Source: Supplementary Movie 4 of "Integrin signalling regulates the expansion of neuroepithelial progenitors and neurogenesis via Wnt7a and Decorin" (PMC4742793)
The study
The authors electroporate the midbrain (mesencephalon) of chick embryos at E2 with a constitutively active human integrin beta-1 (CA*β1) and test how raised integrin signalling affects neuroepithelial progenitors. Electroporation is mosaic, so expressing cells lie among non-expressing ones.

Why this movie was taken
It is part of live imaging of cell shape and behaviour in CA*β1-expressing tissue. Co-electroporated cytoplasmic GFP (shown in grey) fills targeted cells, including their apical and basal processes; untargeted cells are dark. Midbrains were dissected 24–48 h after electroporation, sliced, embedded in collagen and imaged at 37 °C by spinning disk, 20x air objective. Single panel; apical (ventricular) surface at the bottom, basal at the top. Frames are 5 min apart; the first two are paused. Yellow arrows mark the followed cell and its later positions; smaller yellow arrowheads mark processes. No clock or scale bar is visible in the frames supplied.

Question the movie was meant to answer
What does the marked cell do over time, where does it do so relative to the apical and basal surfaces, and what happens to its processes?

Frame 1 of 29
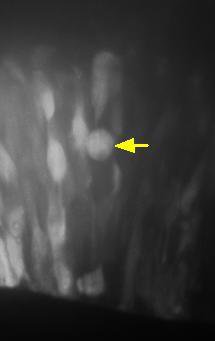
The chick midbrain wall at this stage is a pseudostratified neuroepithelium. Each progenitor normally spans it, with an apical process anchored by junctions at the ventricle and a basal process reaching the basal lamina, where integrins bind laminin and other matrix. Nuclei migrate with the cell cycle: in other neuroepithelia, as here, S phase typically occurs basally and progenitors round up and divide at the ventricular surface. The experiment asks whether constitutively active integrin β1 changes this behaviour in a mosaic tissue. GFP reports which cells took up DNA and outlines their shape, but measures neither integrin activity nor DNA content.

Most labelled progenitors look like interphase cells, with spindle-shaped bodies staggered at different depths and tapering into thin processes, while others have bodies against the ventricle. The marked cell differs: it is nearly spherical and sits somewhat basal of mid-wall, far from the ventricular surface. This suggests mitotic rounding at an ectopic, non-apical position, although without a chromatin marker a dying or detaching cell could look similar. No process can be confidently assigned to it yet; thin ones may be too dim or out of focus. Division into two daughters would settle the question.

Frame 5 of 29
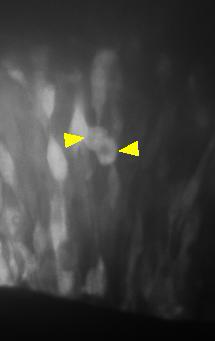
The marked cell has divided where it rounded up, well away from the ventricle. In one five-minute interval, because the opening picture is simply held until now, the single sphere has become two smaller, similar-sized bodies pressed together, each indicated by an arrowhead. This fits anaphase and cytokinesis, in which an actomyosin ring pinches the cell in two, and strongly supports the earlier reading of mitotic rounding. Death is less likely, since it would usually give several unequal fragments.

One daughter lies slightly more apical than the other, so the division axis appears oblique in this plane. The more apical daughter has a dim centre ringed by GFP, probably where condensed chromatin or a re-forming nucleus excludes the protein. The daughters may still share a midbody, which cannot be resolved here.

The cell therefore divided without its body reaching the ventricular surface. Whether it kept a thin apical attachment is unclear, and neither daughter has a process that can be assigned to it yet.

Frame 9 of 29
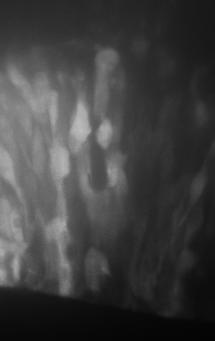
The two daughters are separating and leaving their rounded mitotic state, still well away from the ventricle. Within about five minutes, since the paired image is held for three frames, their touching bodies come apart: the more basal daughter stays near the division site, while its sister shifts apically and elongates. Five minutes later, the body at the basal daughter's position has become a compact spindle with pointed ends. After mitosis, cortical tension falls and cells re-extend, so this tapering may be the start of new processes, but none can be traced to either surface. These last identities rest on position: the arrowheads are gone, and a focus shift could explain some of the abrupt brightening and shape change.

The more apical daughter comes to lie along one edge of a dark oval area that was already present beneath the mother before she divided. The area is bordered by faint labelled cells, one on the side where this daughter settles, and is probably an unlabelled cell or a thin space; its opening did not drive the sisters apart.

At the ventricle, a labelled cell briefly rounds, probably toward mitosis, then looks irregular; division there is not resolved. If mitotic, it would suggest apical rounding continues alongside the ectopic division.

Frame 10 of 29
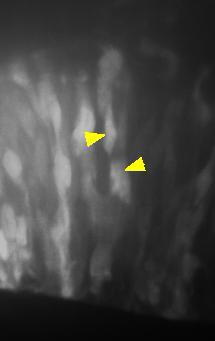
The daughters continue to leave their rounded state, and the more basal one is now re-extending along the apicobasal axis. The arrowheads return on both bodies, supporting the identities I had assigned by position alone. In five minutes the basal daughter's compact spindle has become slimmer, with a long taper pointing toward the basal surface. This is probably a basal process being regrown, or one inherited through mitosis and now refilling with cytoplasm. The taper runs into a labelled cell just basal to it, so where it ends is unclear. Neighbouring cells also dim or narrow, so a focus change may exaggerate the slimming.

The apical daughter remains irregular, with a ragged, forked apical edge. That could be early protrusive activity, but a labelled cell already occupied this side of the dark area before the division, so the fork may be overlap with it.

Both bodies remain far from the ventricle, staggered along the same side of the persistent dark gap, and neither has a traceable apical attachment. Their shapes already differ, but that alone does not indicate different fates.

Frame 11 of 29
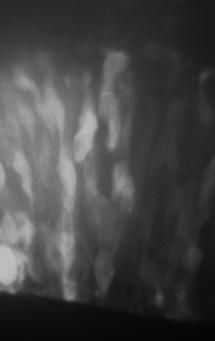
The two daughters remain separate bodies far from the ventricle, and both look more elongated. The apical daughter's outline has gone from irregular to roughly diamond-shaped, narrowing basally and trailing a thin point toward the ventricle from one side. That point continues the longer prong of the earlier fork, but it lies on the side where another labelled cell bordered the dark area before the division. Two overlapping cells would give the same outline, so an apical process cannot yet be credited to the daughter; the point fades long before the ventricular surface in any case. The basal daughter is now a slender column whose basal end merges with the labelled cell above it, so a basal process still cannot be separated from overlap.

The slice has shifted slightly and several neighbours look sharper, so part of this change may come from drift or focus. The daughters' small apical displacement matches the tissue's shift and is not evidence of migration.

At the ventricle, a very bright, rounded cell has come into view at the field's edge. It could be a progenitor rounding for apical mitosis, but no division is visible.

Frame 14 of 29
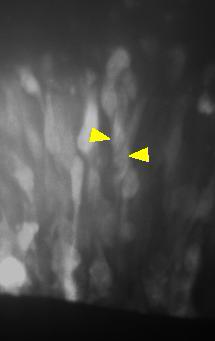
The two daughters are in contact or overlapping again, still far from the ventricle, as both take on slender interphase shapes. Over 15 minutes the more basal daughter holds its depth and lengthens, while the marked position of its sister moves basally relative to it, roughly halving their apicobasal separation. The sister may be moving or extending along the basal daughter, but focus also changed and both are now dim, so a shared bridge or mere overlap cannot be excluded.

A separate oval cell has resolved just apical to the daughters, probably the labelled cell that bordered the dark area before the division. It accounts for much of the earlier diamond outline and its apically directed point, and now trails a thin apical process itself. Neither daughter has a process traceable to the ventricle, unlike a nearby progenitor whose long apical process extends most of the way there.

The bright ventricular cell stays round for these 15 minutes and sits slightly closer to the ventricle. This is compatible with mitotic rounding, but also with a dying cell; its GFP is too bright for the display to resolve a division inside it.

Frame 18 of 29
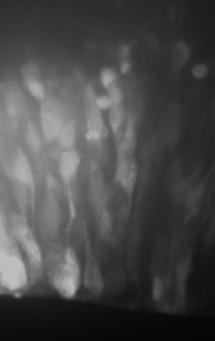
Labelled neighbours appear to be dying on the basal side, while the daughters stay together and keep their elongated shapes. The bright spindle cell beside the daughters is intact at first, then within about 10 minutes loses most of its body signal and gives way to several small, unequal beads. The rounded basal part of the labelled profile beyond the daughters breaks into fragments slightly earlier, although a body just apical to it persists. This fits apoptotic blebbing, driven by caspases and actomyosin, and contrasts with the marked cell's even split. Whether integrin activation, slicing or illumination caused it cannot be told here.

Midway, the returning arrowheads place the daughters a little farther apart along the apicobasal axis, a small change on dim, overlapping bodies. They then blend into a labelled column whose apical end tapers toward the ventricle, but that end may belong to the oval neighbour. Neither daughter's body has reached the ventricle.

At the ventricle, another labelled cell broadens into a teardrop, perhaps approaching mitosis. The very bright cell stays round, then begins to elongate; whether it has divided cannot be seen through its clipped signal.

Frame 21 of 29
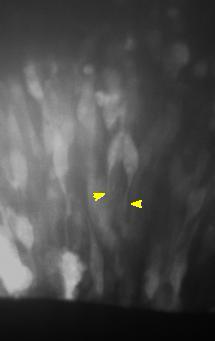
Two spindles marked as the daughters now appear to be extending apical processes while their bodies stay far from the ventricle. The arrows place them side by side at similar depth, so they are no longer staggered. Over 15 minutes their merged outline resolves into two spindles touching basally, each tapering into a thread toward the ventricle. The threads fade well short of it, and better focus may contribute. An inherited apical process would most simply go to one daughter, so two suggest that at least one is new, probably driven by actin and microtubules, though splitting or GFP refilling remains possible. In early mouse cortex, a daughter detached from the apical surface can regenerate its endfoot (PMC7892903).

The markings also affect identity. The tapering end I gave to the oval neighbour shifts steadily basally and becomes one marked spindle, and no separate oval cell remains beside it. That spindle is probably a daughter, but its continuity through the overlap rests on the authors' arrows.

Debris persists basally. At the ventricle, the very bright round cell re-elongates basally, as after apical mitosis, though no division is resolved. The teardrop cell becomes ragged with a narrowed foot instead of rounding, weakening my suggestion of approaching mitosis.

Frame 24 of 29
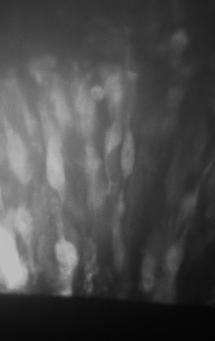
The daughters are rebuilding a bipolar shape, and at least one now has a basal process as well as an apical one. Their bodies, joined basally at first, come apart side by side over about 10 minutes. One becomes a smooth spindle with a fine thread running basally to the outer zone of labelled cells, where an arrowhead marks it. Its contact with the basal lamina cannot be seen. Its apical process points into another labelled profile closer to the ventricle, so its end is uncertain. The sister's curved apical process ends in a small kinked or forked tip well short of the ventricle, perhaps an exploratory, actin-rich tip, but possibly just where it leaves focus. Whether the basal thread was inherited or regrown remains open.

At the ventricle, the former teardrop cell has a rounder body set slightly basally, plus a bright apical foot and a basal process. Nuclear movement is possible, but division is not seen. Beside it, a slender cell becomes beaded, probably degenerating.

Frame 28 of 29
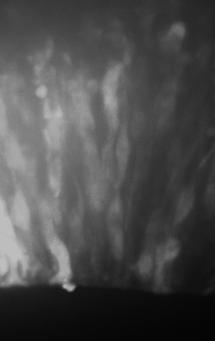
The daughters keep their bipolar interphase shape and both hold an apical process, with their bodies still far from the ventricle. Arrowheads mark one process at its kinked tip, about a quarter of the way from the bodies to the ventricle, and the other about halfway, beside the labelled profile I could not separate from it; that profile may therefore include the process itself. The longer one has advanced since it was first marked, while its sister's tip has barely moved. Neither visibly forms an apical endfoot. Both daughters then dim, the kinked one most, so later apparent shortening is probably loss of focus rather than retraction.

Around them the tissue is deteriorating. The bright spindle progenitor nearby breaks into irregular pieces within about 15 minutes, probably dying, and the beaded ventricular cell fades. The former teardrop cell lengthens into a column, and its apical foot bulges into the lumen as a bright knob. This could be blebbing or the start of apical shedding, but no detachment is seen. The very bright ventricular cell, round earlier and since elongated, now ends in splayed feet. These could be two daughters after an apical division hidden by its clipped signal, or one branched or overlapping cell.

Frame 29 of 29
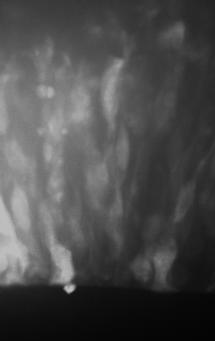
The former teardrop cell is shortening and thickening against the ventricle as its luminal knob becomes more pinched off. In five minutes its curved column becomes a broad apical body with a thin basal tail. The knob rounds up beneath a narrow, dim neck, but separation is not resolved. In chick neural tube, newborn neurons shed their apical tip, but they then withdraw basally (PMC5653239). This body stays apical, so blebbing in a stressed cell fits at least as well. Nearby, the dying progenitor breaks into more beads, and a basal round fragment now appears as a pair, more likely debris than a division.

The daughters are unmarked and dim. One is still a clear spindle whose apical thread runs into the labelled profile nearer the ventricle; its sister's process can no longer be followed. Overall, the marked cell divided away from the ventricle, and its daughters stayed there and became elongated, extending apical processes, with a basal one seen on at least one. Neither visibly re-formed an apical endfoot. One cell without a control cannot show that active integrin caused this, nor what the daughters become.

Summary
The midbrain wall is a pseudostratified epithelium whose progenitors normally link ventricle to basal lamina and, in this and other neuroepithelia, divide apically. Here a GFP-labelled cell, rounded basal of mid-wall at the start, split into two similar daughters within one five-minute interval (frame 5), probably through ordinary mitotic rounding and cytokinesis. The daughters had separated by about 10 min (frame 8) and lost their round shape by about 20 min (frame 10). They came into contact or overlapped at about 40 min (frame 14), then lay side by side, each extending an apical process, by about 75 min (frame 21). By about 90 min (frame 24) both were elongated, and one had a thin basal process. Their bodies never reached the ventricle, and one was still a clear spindle there at about 115 min (frame 29). Several neighbours fragmented, probably dying, so late behaviour may partly reflect slice stress. Times allow for held pictures: frames 1–4 are one image, as are frames 5–7.

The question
Partly answered. The marked cell divides away from both surfaces, and this is clear: a sphere in frame 1, two equal bodies in frame 5. The marked daughters remain non-apical and become spindle-shaped (frames 10–24), although overlap with an oval neighbour (frames 14–18) means one identity rests on the authors' arrows. Each extends a process toward the ventricle (frames 19–25), and one has a basal thread (frames 23–24). One apical process ends in a kinked tip about a quarter of the way to the ventricle; the other is marked about halfway, where it runs into a labelled profile. The movie does not show whether the mother kept an apical attachment, whether processes were inherited or regrown, or whether any reached a surface. In the paper's hWTβ1 slice the followed cells divide at the ventricle, and another CA*β1 slice has a second non-apical division, but selected slices give no frequency and cannot establish that CA*β1 caused this.

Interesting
First, both marked daughters aim processes apically although their bodies never visit the ventricle, so apicobasal direction may be read from neighbours or matrix, or from an inherited process. I am fairly sure of the orientation, unsure of its origin. Membrane GFP with labelled centrosomes and ZO-1, imaged in 3D from before mitosis, would test this.

Second, apical cell cycling may continue in the same slice: a very bright ventricular cell rounds (frames 12–17), then re-elongates basally (frames 18–23), but its clipped signal hides any division. A chromatin reporter at lower exposure would settle it. Another ventricular cell forms a luminal knob that narrows at its neck (frames 28–29). This could be apical shedding or blebbing; I favour blebbing slightly, because the body stays apical. N-cadherin and actin reporters, a caspase sensor and longer imaging would separate them.

Third, several labelled cells break into unequal beads (frames 16–18, and again in frames 27–29). Apoptosis is likely, its cause unknown: integrin activation, electroporation, slicing or light. Comparing cleaved caspase-3 in GFP-only and CA*β1 embryos, in fixed intact tissue and in slices with or without illumination, would tell.

